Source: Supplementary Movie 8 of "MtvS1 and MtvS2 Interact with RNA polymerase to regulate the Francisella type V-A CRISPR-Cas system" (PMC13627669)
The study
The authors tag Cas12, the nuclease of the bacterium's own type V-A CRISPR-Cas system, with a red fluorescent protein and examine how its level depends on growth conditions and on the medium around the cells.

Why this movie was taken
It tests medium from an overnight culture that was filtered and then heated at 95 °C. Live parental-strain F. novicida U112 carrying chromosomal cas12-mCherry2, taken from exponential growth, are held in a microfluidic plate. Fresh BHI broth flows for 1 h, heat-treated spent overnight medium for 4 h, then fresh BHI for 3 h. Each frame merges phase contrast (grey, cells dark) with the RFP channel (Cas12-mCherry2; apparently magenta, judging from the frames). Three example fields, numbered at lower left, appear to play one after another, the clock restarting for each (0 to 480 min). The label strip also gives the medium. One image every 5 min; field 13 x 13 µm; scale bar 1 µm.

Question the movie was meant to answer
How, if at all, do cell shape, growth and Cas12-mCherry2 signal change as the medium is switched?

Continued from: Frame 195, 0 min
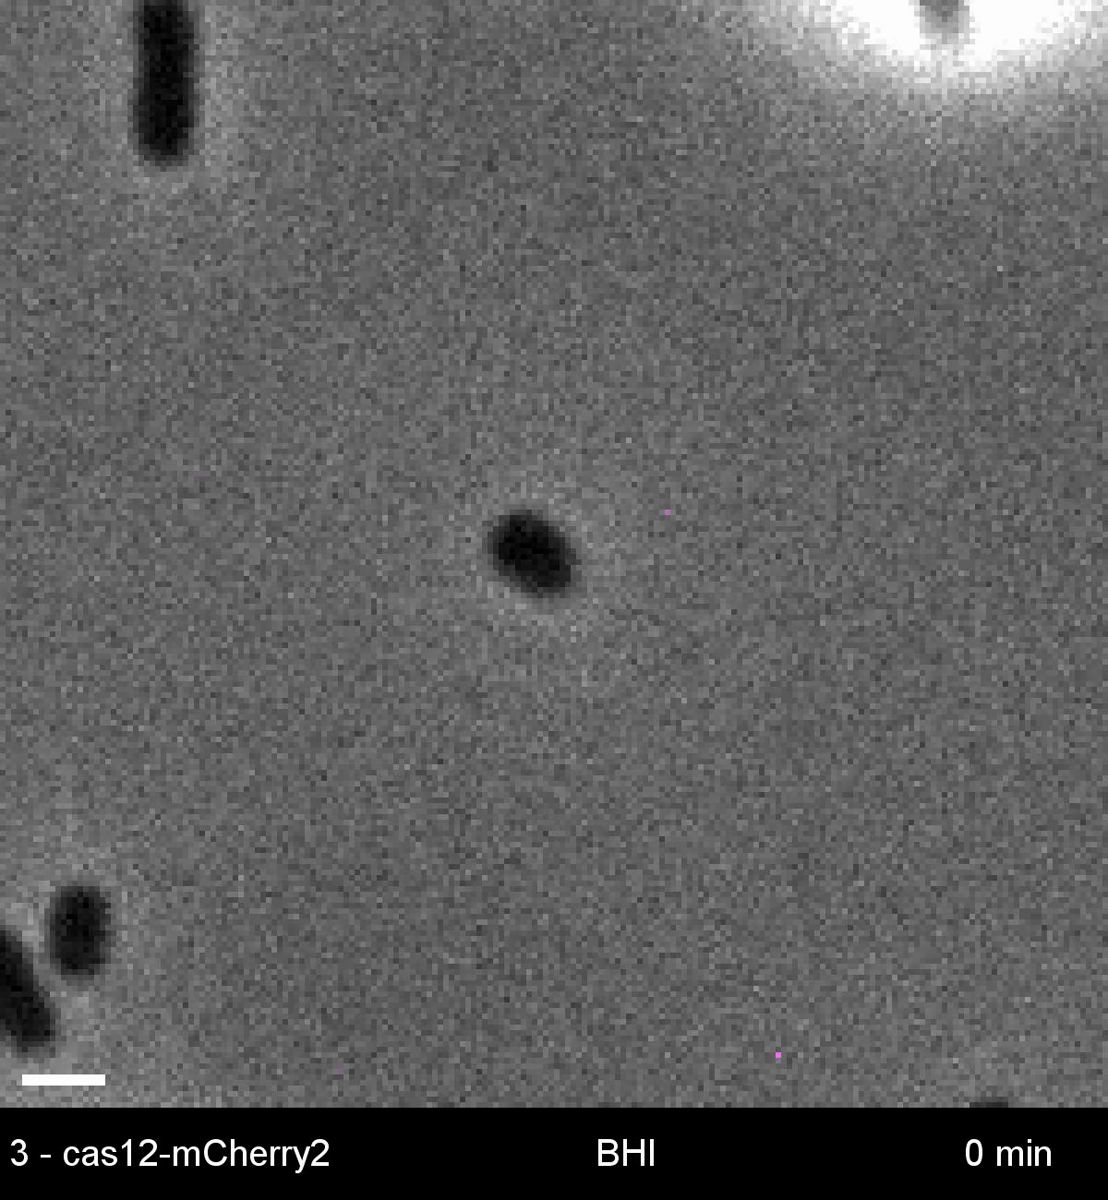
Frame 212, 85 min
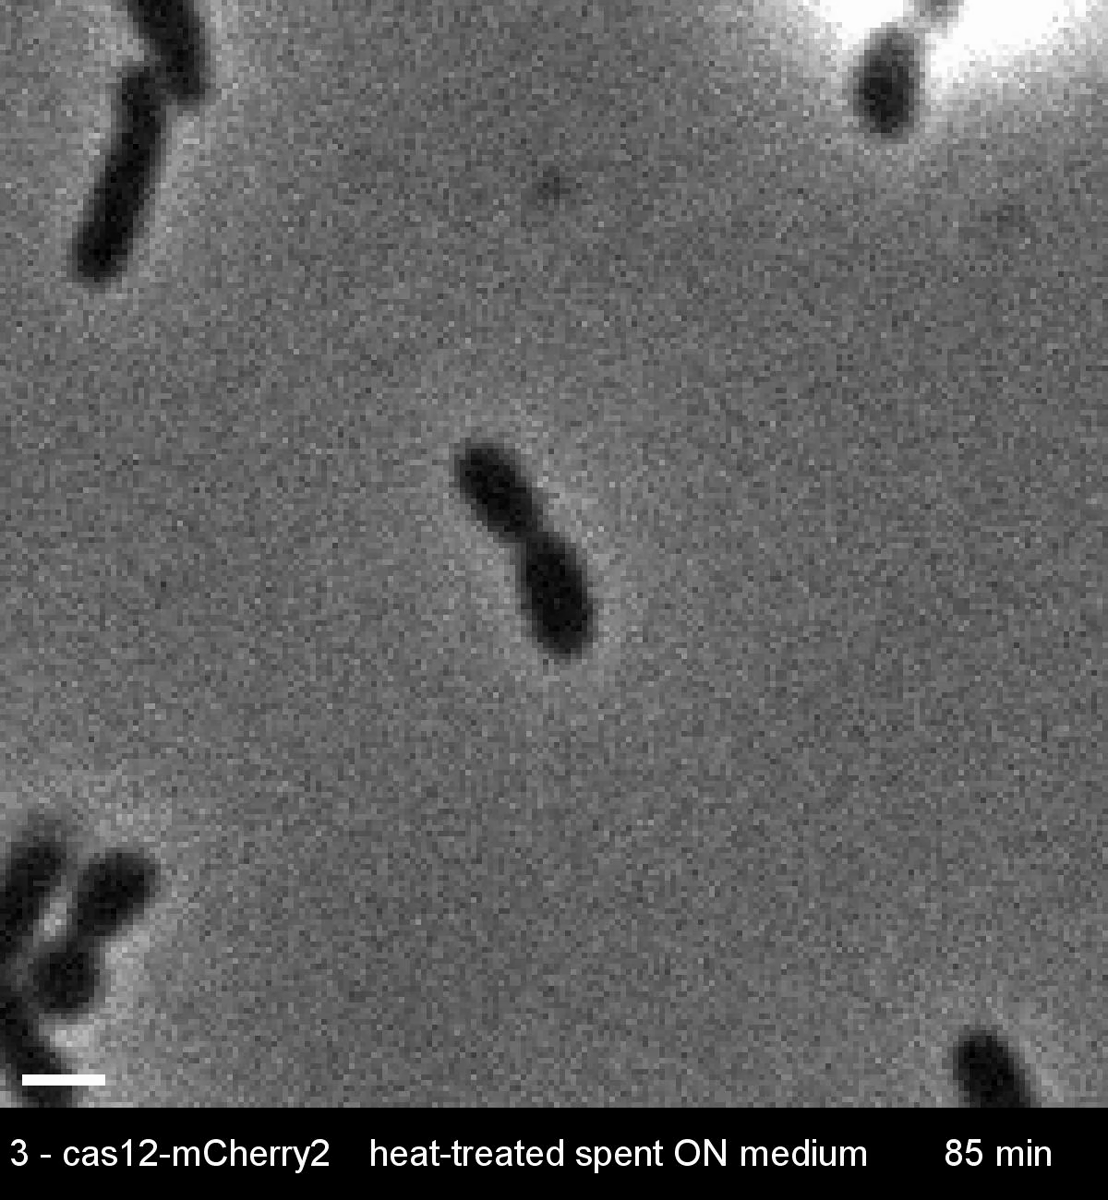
The cells grow quickly in fresh BHI and carry divisions already under way into heat-treated spent medium. The central founder lengthens from about 1.2 to 2 µm in 30 min, has a waist by 40 min and is deeply constricted by 55 min. Its cell cycle was therefore committed to division before the switch at about 60 min. By 85 min its two offspring, each roughly 1.4 to 1.5 µm, meet at a slight angle, so they are separated or nearly so.

The pair adds little length between 70 and 85 min, suggesting that slowing starts early in the exposure, and the daughters look slimmer, as in the second field. Near the field edge, a daughter pinched off from the rod by 40 min has reached about 2.6 µm without a clear waist, making it a good candidate to divide in spent medium. The short cell in the neighbouring cluster also constricts deeply.

Cas12-mCherry2 remains undetectable, but 25 min is too early to judge induction.

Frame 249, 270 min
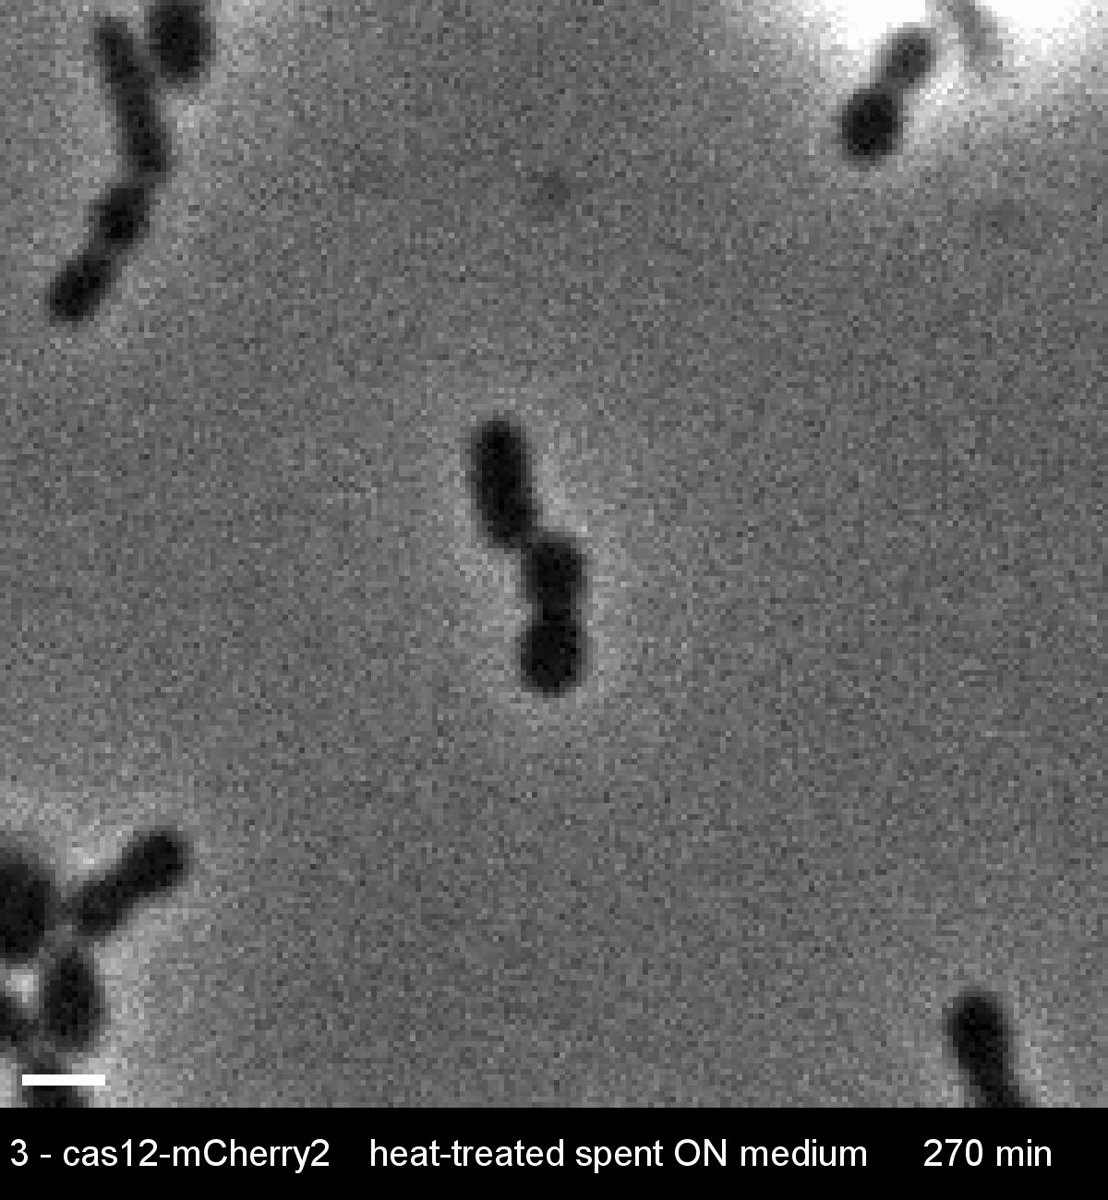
The cells almost stop growing yet complete or begin several divisions in heat-treated spent medium, so this field again argues against a full arrest of the cell cycle. The long rod near the field edge, flagged earlier as likely to divide, splits by about 115 min. Its lower daughter then develops a waist by 210 min and is deeply constricted by 270 min. The lower central daughter lengthens from about 1.4 to 2 µm over more than 150 min, then pinches sharply at midcell between 240 and 270 min, as does the cell near the bright region. Its upper sister reaches only about 1.6 µm without a waist.

The central pair's area rises only about 12% between 100 and 270 min, more than tenfold slower than in BHI, so these divisions mostly partition existing material. The cells probably use leftover nutrients or internal reserves. Shape responses differ between neighbours: the slender rod near the edge lengthens while narrowing, whereas the cell beside it and one in the lower cluster become nearly round, a partial version of the rounding that unheated medium causes in the companion movie.

Cas12-mCherry2 gives only a few single pixels, but from about 230 min several fall inside the upper central daughter at different positions. They may mark a trace of fusion protein; there is still no cell-wide signal or strong induction.

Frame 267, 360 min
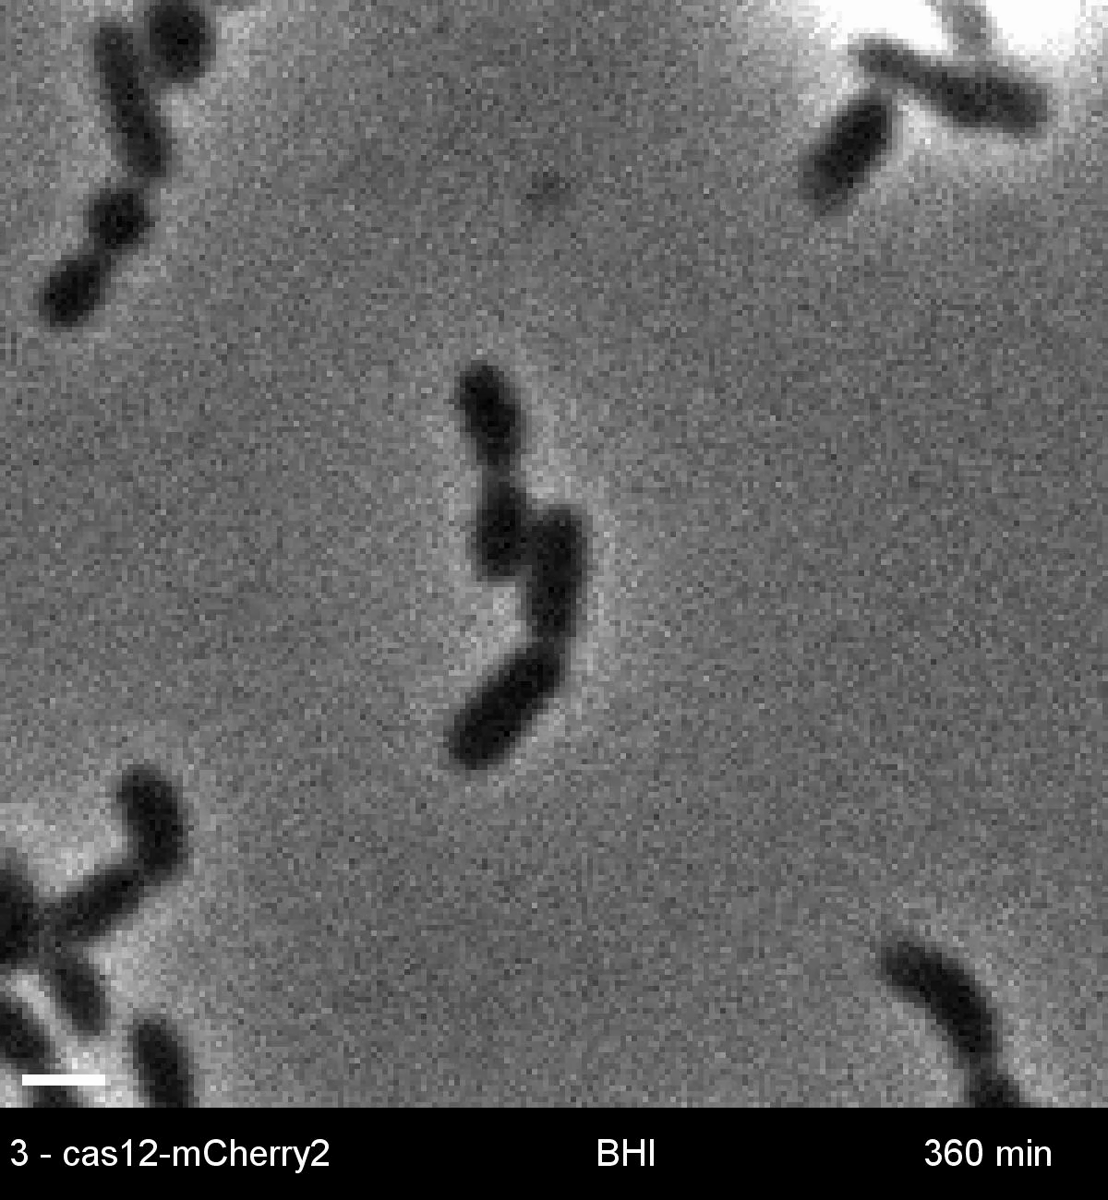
Fresh BHI at about 300 min quickly restores growth and division in most cells. The upper central sister, unwaisted at 285 min, has a waist by 315 min, is deeply pinched by 330 min and is two cells of about 1.2 µm by 360 min. So fast a start from only 1.6 µm again fits a cell held just short of septation. Its lower neighbours, roughly 0.9 µm each at 270 min, reach about 1.6 µm and hinge apart, so recovery involves real growth as well as completion of septa. The lower-edge cluster and the lone cropped rod also divide; a formerly round cluster cell first lengthens back into a rod, so rounding was reversible there.

The group containing the long edge rod is the exception: its deeply constricted cell pulls apart, but the halves and the slender rod barely lengthen. They stay phase-dark, so they are probably slow to restart rather than dead. Many newborns remain about 0.65 µm wide, so width again lags behind growth.

Cas12-mCherry2 pixels recur inside the upper central sister in most frames from 280 to 305 min, up to a few at once, and again at 320-325 min, then disappear as it divides. While the medium is dark, this is unlikely to be random noise. It suggests slight Cas12 accumulation late in exposure, diluted by regrowth, though autofluorescence is possible; no cell fills with signal.

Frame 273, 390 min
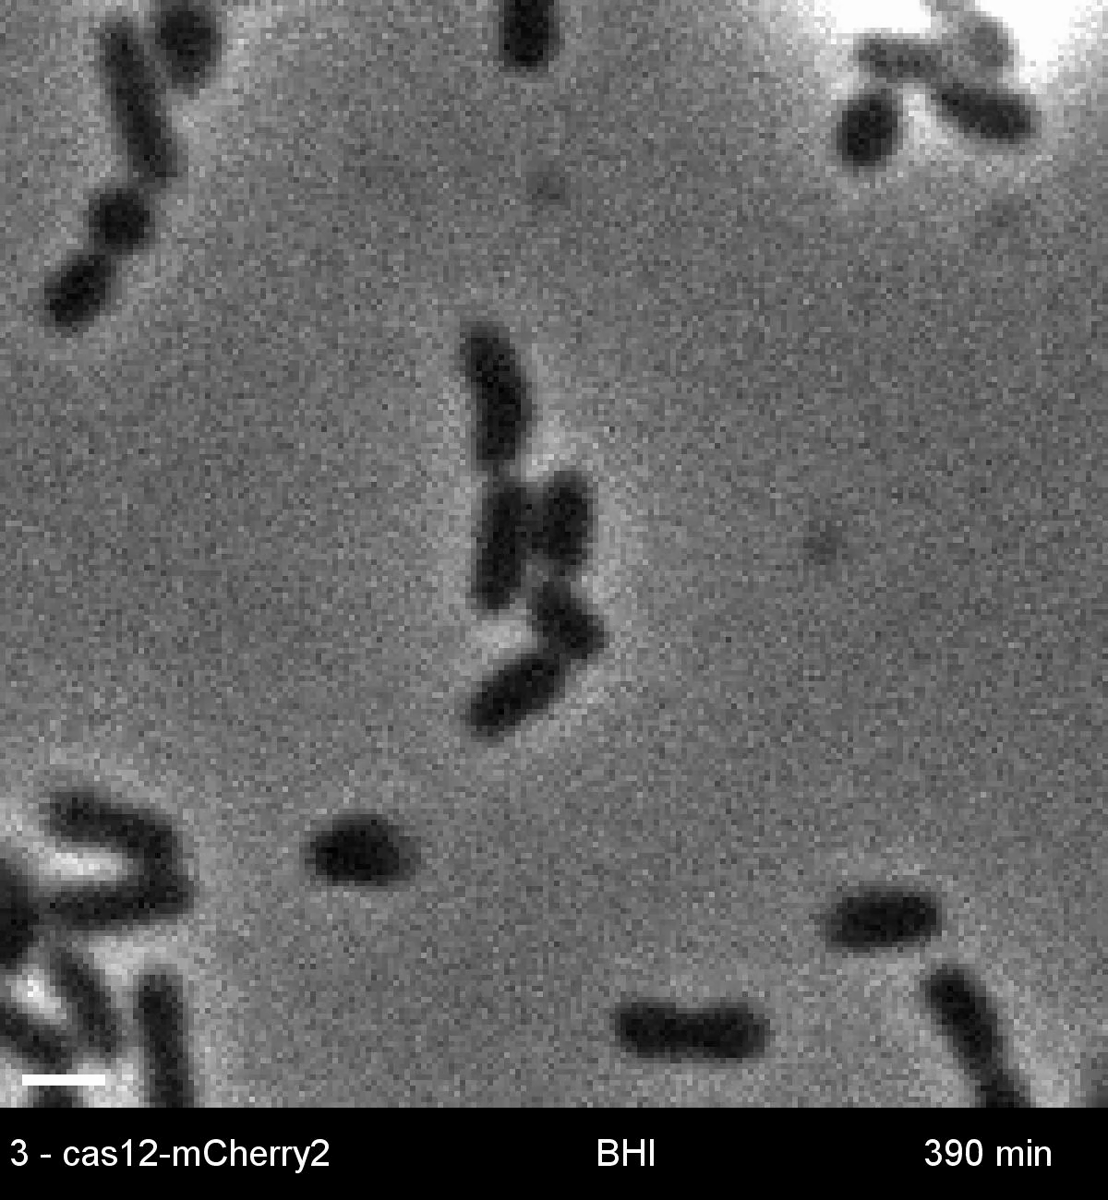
Recovering cells now complete a second round of growth and division at close to the pre-treatment pace. The upper two central cells lengthen from about 1.2 to 1.6 µm in 30 min, which extrapolates to a doubling in a little over an hour. The two lower central rods constrict at about 1.6 µm by 370 min. One becomes two short offspring, while the other abruptly shortens at 375 min, just as a free cell appears nearby, probably its detached daughter.

Rods near the lower edge and beside the bright region also lift one end out of focus and then shorten, consistent with newborns being shed into the flow. Cell counts in the field therefore understate multiplication. Division at about 1.6 µm, versus 2 µm before exposure, again suggests incompletely restored division size.

The group containing the long edge rod still barely lengthens after 90 min in BHI, although its cells stay phase-dark. Delayed restart remains possible, but lasting damage is becoming harder to exclude.

Cas12-mCherry2 remains undetectable.

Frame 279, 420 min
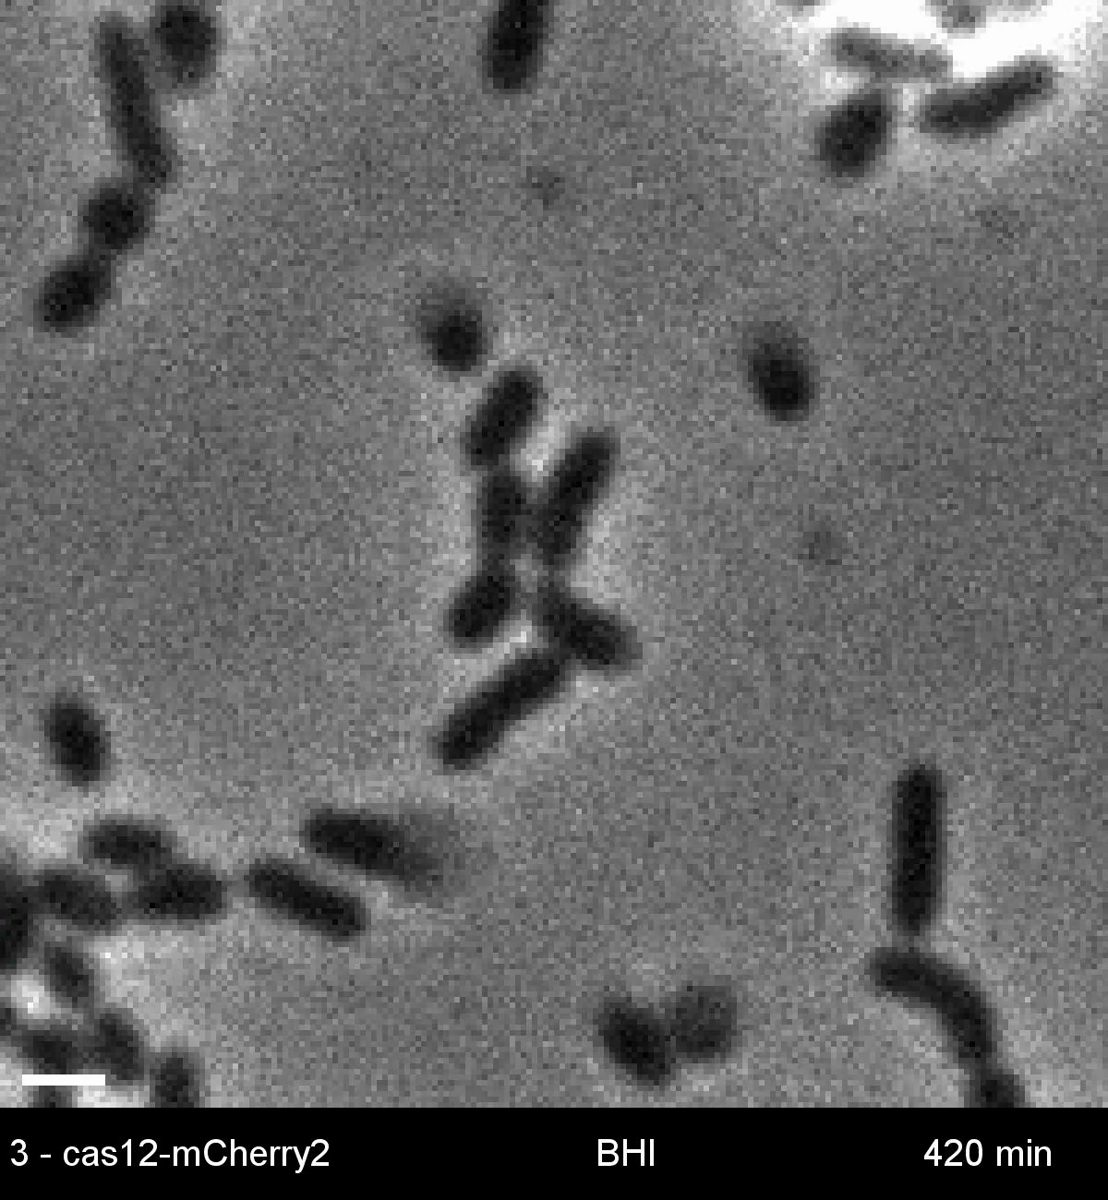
The central lineage is back to roughly hourly division, and its division size is approaching the pre-treatment value. The upper two central cells, born by about 360 min, elongate to about 1.8-2 µm, pinch, and have become four by 415-420 min. This weakens the earlier picture of persistently small divisions. The lowest central rod has likewise grown from about 1.4 to 1.9 µm without a clear waist, so added length again precedes septation. Biosynthesis and division are therefore probably returning to balance, although many cells remain slim.

The lower-edge cluster divides repeatedly. One rod splits by 400 min, and its upper daughter apparently becomes the free rod beside the cluster at 405 min, supporting shedding; that rod keeps growing. The waisted rod nearby separates by about 405 min, and its halves hinge apart.

The group with the long edge rod shows no clear lengthening after 120 min in BHI, so growth recovery remains heterogeneous; lasting damage is increasingly plausible. Cas12-mCherry2 is undetectable in the central lineage; single pixels at 405 and 415 min both fall in one densely dark cell of the edge cluster.

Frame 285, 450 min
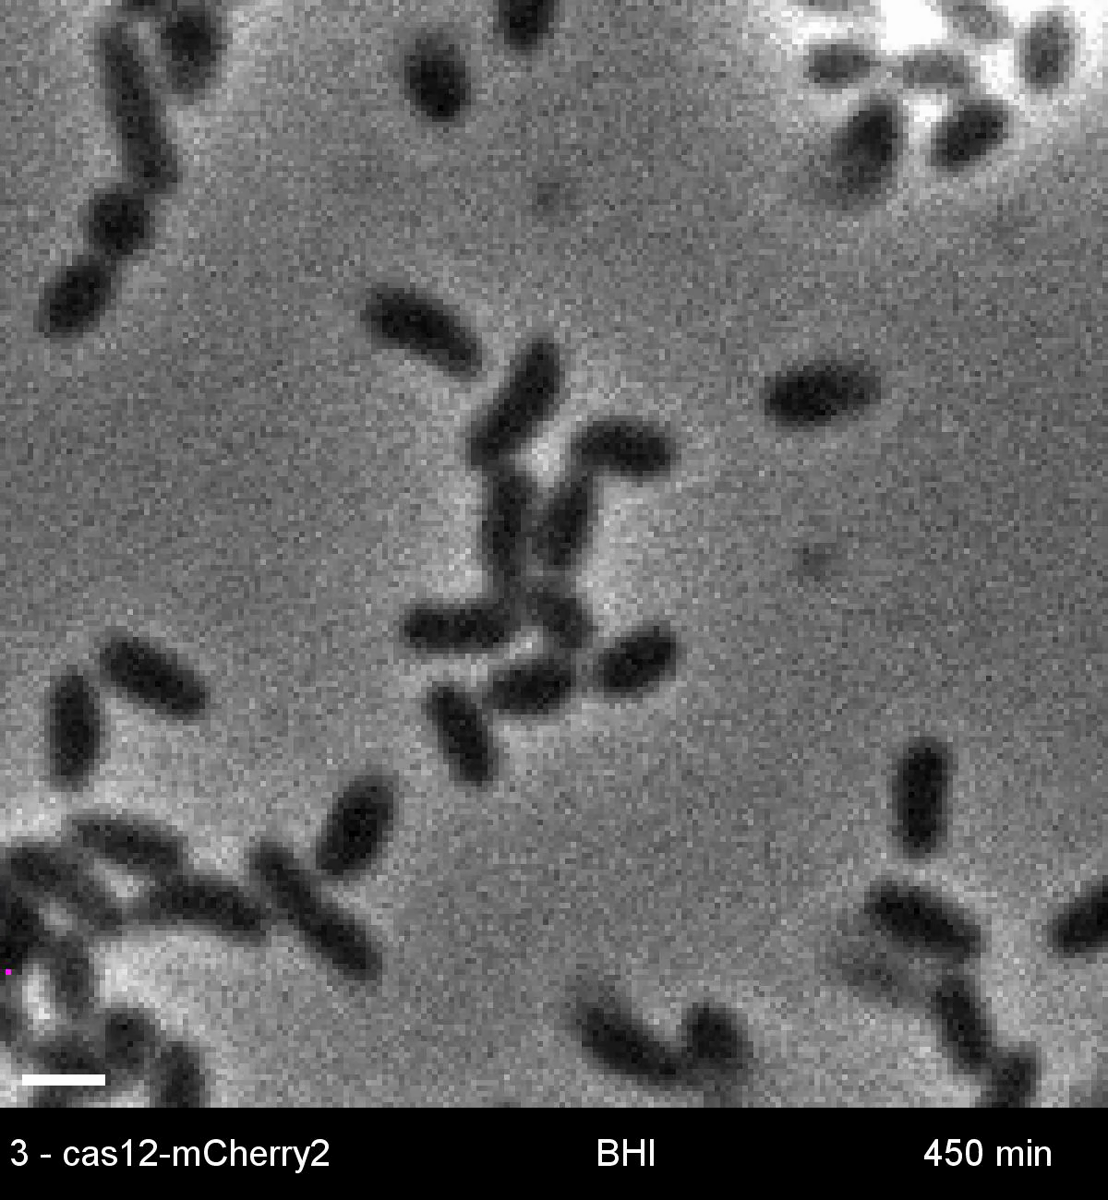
The cells keep growing and dividing at close to their pre-treatment pace. Three central rods split between about 430 and 445 min: the lowest at about 1.9 µm and the right-hand one at about 1.8 µm, approaching the founder's division length, while their lower neighbour divides while still shorter. A rod in the lower-edge cluster lengthens from about 1.5 to 2 µm in 30 min, a doubling of a little over an hour. Its tilted neighbour becomes one short cell at 430 min just as a free cell appears nearby, again consistent with a shed daughter.

The group with the long edge rod still does not lengthen after 150 min in BHI, while nearby cells multiply. Durable damage or deep dormancy is therefore more likely than a short lag, although the cells stay phase-dark.

Cas12-mCherry2 pixels now recur in or beside one densely dark edge-cluster cell in most frames, so noise alone no longer suffices. A slightly higher Cas12 level or autofluorescence could explain them; other cells remain undetectable.

